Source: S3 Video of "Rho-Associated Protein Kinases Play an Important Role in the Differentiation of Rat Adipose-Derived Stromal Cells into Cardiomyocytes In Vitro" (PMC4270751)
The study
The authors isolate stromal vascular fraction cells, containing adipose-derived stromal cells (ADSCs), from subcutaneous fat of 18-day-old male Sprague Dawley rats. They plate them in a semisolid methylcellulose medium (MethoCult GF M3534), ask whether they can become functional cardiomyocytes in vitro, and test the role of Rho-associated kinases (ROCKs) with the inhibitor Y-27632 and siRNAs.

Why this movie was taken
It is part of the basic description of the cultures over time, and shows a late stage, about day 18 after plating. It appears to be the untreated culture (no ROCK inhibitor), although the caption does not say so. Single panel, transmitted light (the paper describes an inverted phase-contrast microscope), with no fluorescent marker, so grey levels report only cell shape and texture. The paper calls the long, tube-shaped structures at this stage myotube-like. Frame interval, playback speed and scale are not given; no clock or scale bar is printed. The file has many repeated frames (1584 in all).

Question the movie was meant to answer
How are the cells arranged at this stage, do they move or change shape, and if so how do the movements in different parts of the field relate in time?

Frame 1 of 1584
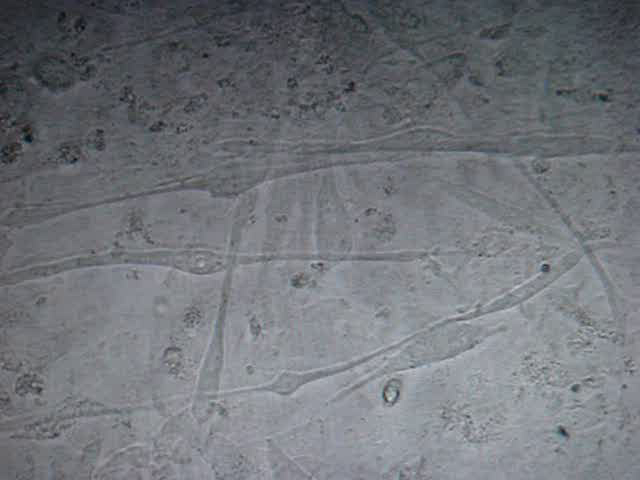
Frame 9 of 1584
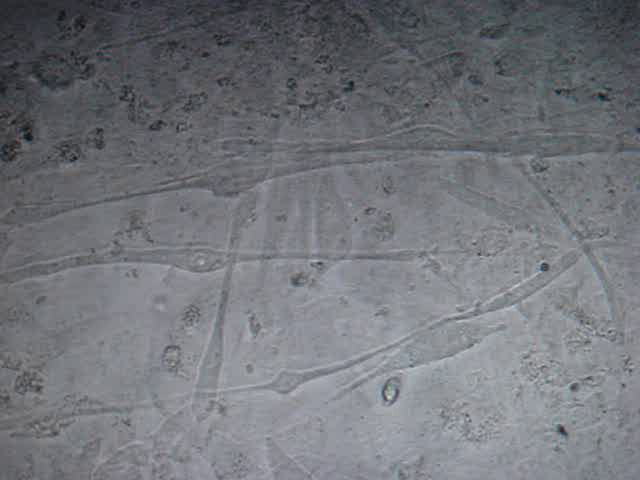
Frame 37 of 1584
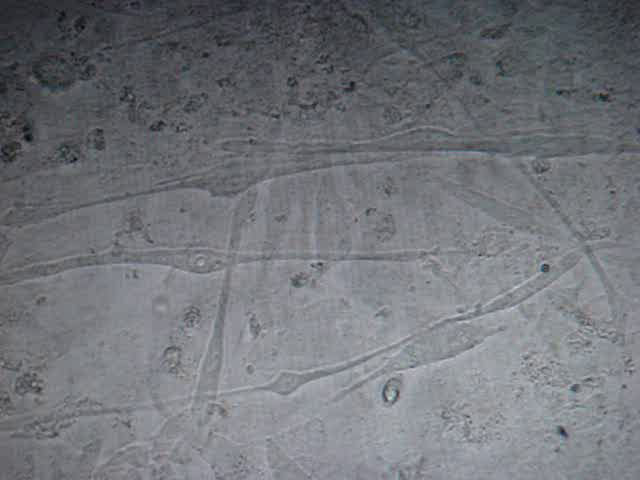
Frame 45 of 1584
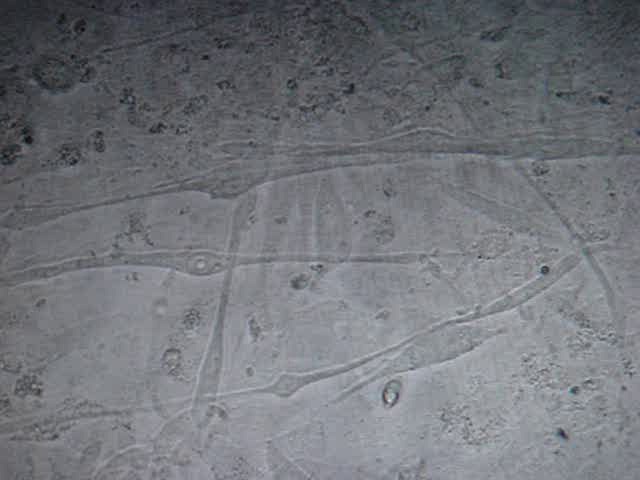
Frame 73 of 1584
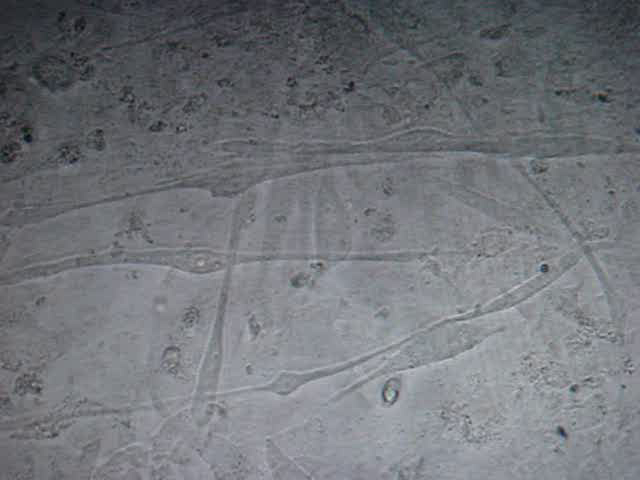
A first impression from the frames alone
Two touching tubes beat at nearly the same average rate without locking, and the faster one changes several times. Seen: about 135 beats in the upper tube and 136 to 137 in the upright tube. Their timing starts together, slips a whole cycle between frames 113 and 313, and keeps wandering. A fixed conduction delay would keep the relative timing constant, and a working junction between oscillators this close in rate would be expected to hold it. Inference: each tube has its own fluctuating pacemaker and the crossing is electrically silent or nearly so. The puzzle is why the rates match so closely without coupling. A common origin and medium could explain it, as could a shared slow signal such as a secreted factor. Known from other rat fat-derived cultures: single cells beat independently before joining (PMC5290532).

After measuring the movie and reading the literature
Crossing muscle-like tubes keep separate, wandering beats
In the one day-18 movie of a fat-derived culture described as beating in synchrony, the two main crossing muscle-like tubes beat at almost the same average rate but drift in and out of step, and a probable third activity in the upper bundle runs at a different rate.

First, what cannot be tested here: whether the tubes touch and whether current passes between them. That needs pacing, calcium or voltage imaging and connexin staining. The result below concerns movement, in one pair of tubes in one movie.

The field shows long muscle-like tubes from fat-derived cells at about day 18. The paper says that by now they form a cohesive network and contract synchronously, citing this movie. For its two main moving tubes the movie shows otherwise.

After removing camera drift, rhythmic motion lies on a near-horizontal upper tube and on an upright unit that passes beneath it, from a cell near the top edge to the bottom of the field. The upper tube makes 135.0 beats in 4 of 4 regions, the upright unit 136.5 in 5 of 5. Each behaves as one unit: phase-locking inside a tube is 0.94-0.997 and rate fluctuations correlate at 0.96-0.97. The method therefore finds locking where it exists.

Between the tubes it finds none. Relative timing moves 0.98 cycle between frames 113 and 313, reaches -1.75 at 352, returns to -0.14 at 1030 and falls to -1.70 at 1370. Locking (0.28) is within the time-shifted range. Rate fluctuations correlate at 0.02, and rates do not depend on relative phase. In a simple simulation, mutual coupling of about 4% of the rate would have been visible.

Some measurements lean the other way. Relative phase favours one range, wanders somewhat less than independent sums predict over 33 beats, and once stays nearly constant for 357 frames. That epoch is unremarkable in shifted data (p 0.24), but coupling of about 2% or less cannot be excluded.

The first reader's puzzle, why uncoupled tubes match so closely, loses force. Another activity runs along the upper bundle at about 210 beats, 1.56 times the upper tube's rate, unlocked at the ratios tested; its rate may be aliased. The same medium does not impose one rate, so the near-match of one pair is plausibly chance.

S1 shows a tube and a round cell beating apart, as the paper says for that stage; S2 is undecided and S4 uninformative.

A rat study reports independent beating before fusion. The nearest paper, on mouse cells in methylcellulose, calls tube beating only 'in part' synchronous; older mouse clusters synchronise. What is new is a measured, unlocked pair of formed tubes in a movie offered as an example of synchrony. It corrects a description more than it reveals a mechanism.

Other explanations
1. Weak or intermittent coupling (about 17%). For: clustering of relative phase, less wander than independent sums at 33 beats, a 357-frame epoch, PLV close to the null 95th percentile. Against: epoch p 0.24; phase-dependence tests p 0.25-0.61.
2. Shared slow rate signal acting on both tubes (about 5%, may coexist with the best explanation). Against: rate correlation 0.02 at zero lag and at most 0.09 at lags to 36 frames. Static shared influences (temperature, age, medium) are not excluded.
3. Artefact of drift, focus or repeated frames (under 3%). Against: different rhythms in the same registered frames, on different structures, with stable phase inside each.
4. Synchronous beating with a fixed delay, as the paper's word suggests (under 2% for this pair). Against: phase wanders through about 1.75 cycles.
5. Skeletal myotubes, which need not be coupled, rather than cardiomyocytes (identity, not timing; untested in this field). The paper reports beating cells MyoD-negative and cMHC/cTnI-positive; a mouse study finds mixed cardiac/skeletal phenotypes.

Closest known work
PMC4206990 (opened, passages), closest: mouse fat SVF in methylcellulose; thick multinucleated tubes beat 'in part in a synchronous way', which implies that some do not. Left as new: the measured timing of one crossing pair, in rat.
PMC5290532 (opened, passages): rat SVF on gelatin; cells beat independently first, concurrently after fusion into myotubes; calcium transients independent and fluctuating. Differs: here formed tubes at day 18 are unlocked.
PMC7810870 (opened, passages): mouse SVF beating clusters synchronised at day 28, connexins 40/43 expressed. Opposite outcome, later stage.
PMC517946 (opened, passages): two independently beating rat cardiac myocytes synchronised 90 min after contact; shows what coupling would do.
PMC3123623, PMC8178324, PMC5684290 (abstract openings only): synchronisation and interval fluctuation in coupled cardiomyocytes.

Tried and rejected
Repeated-frame test: no 4-frame repeat pattern in the kept frames, so the stated 396 distinct frames could not be verified. The 210 activity as a locked multiple of the 135 unit: rejected at 1:1, 3:2, 2:1 and 8:5. A weaker 165 band in the same places is unexplained. The middle of the upper tube, near the crossing, carries mixed rhythms and was not used for phase. First pass on S1/S2 was swamped by start-up drift; repeated without the first 90 kept frames. Long quiet epoch as intermittent locking: not above surrogates.

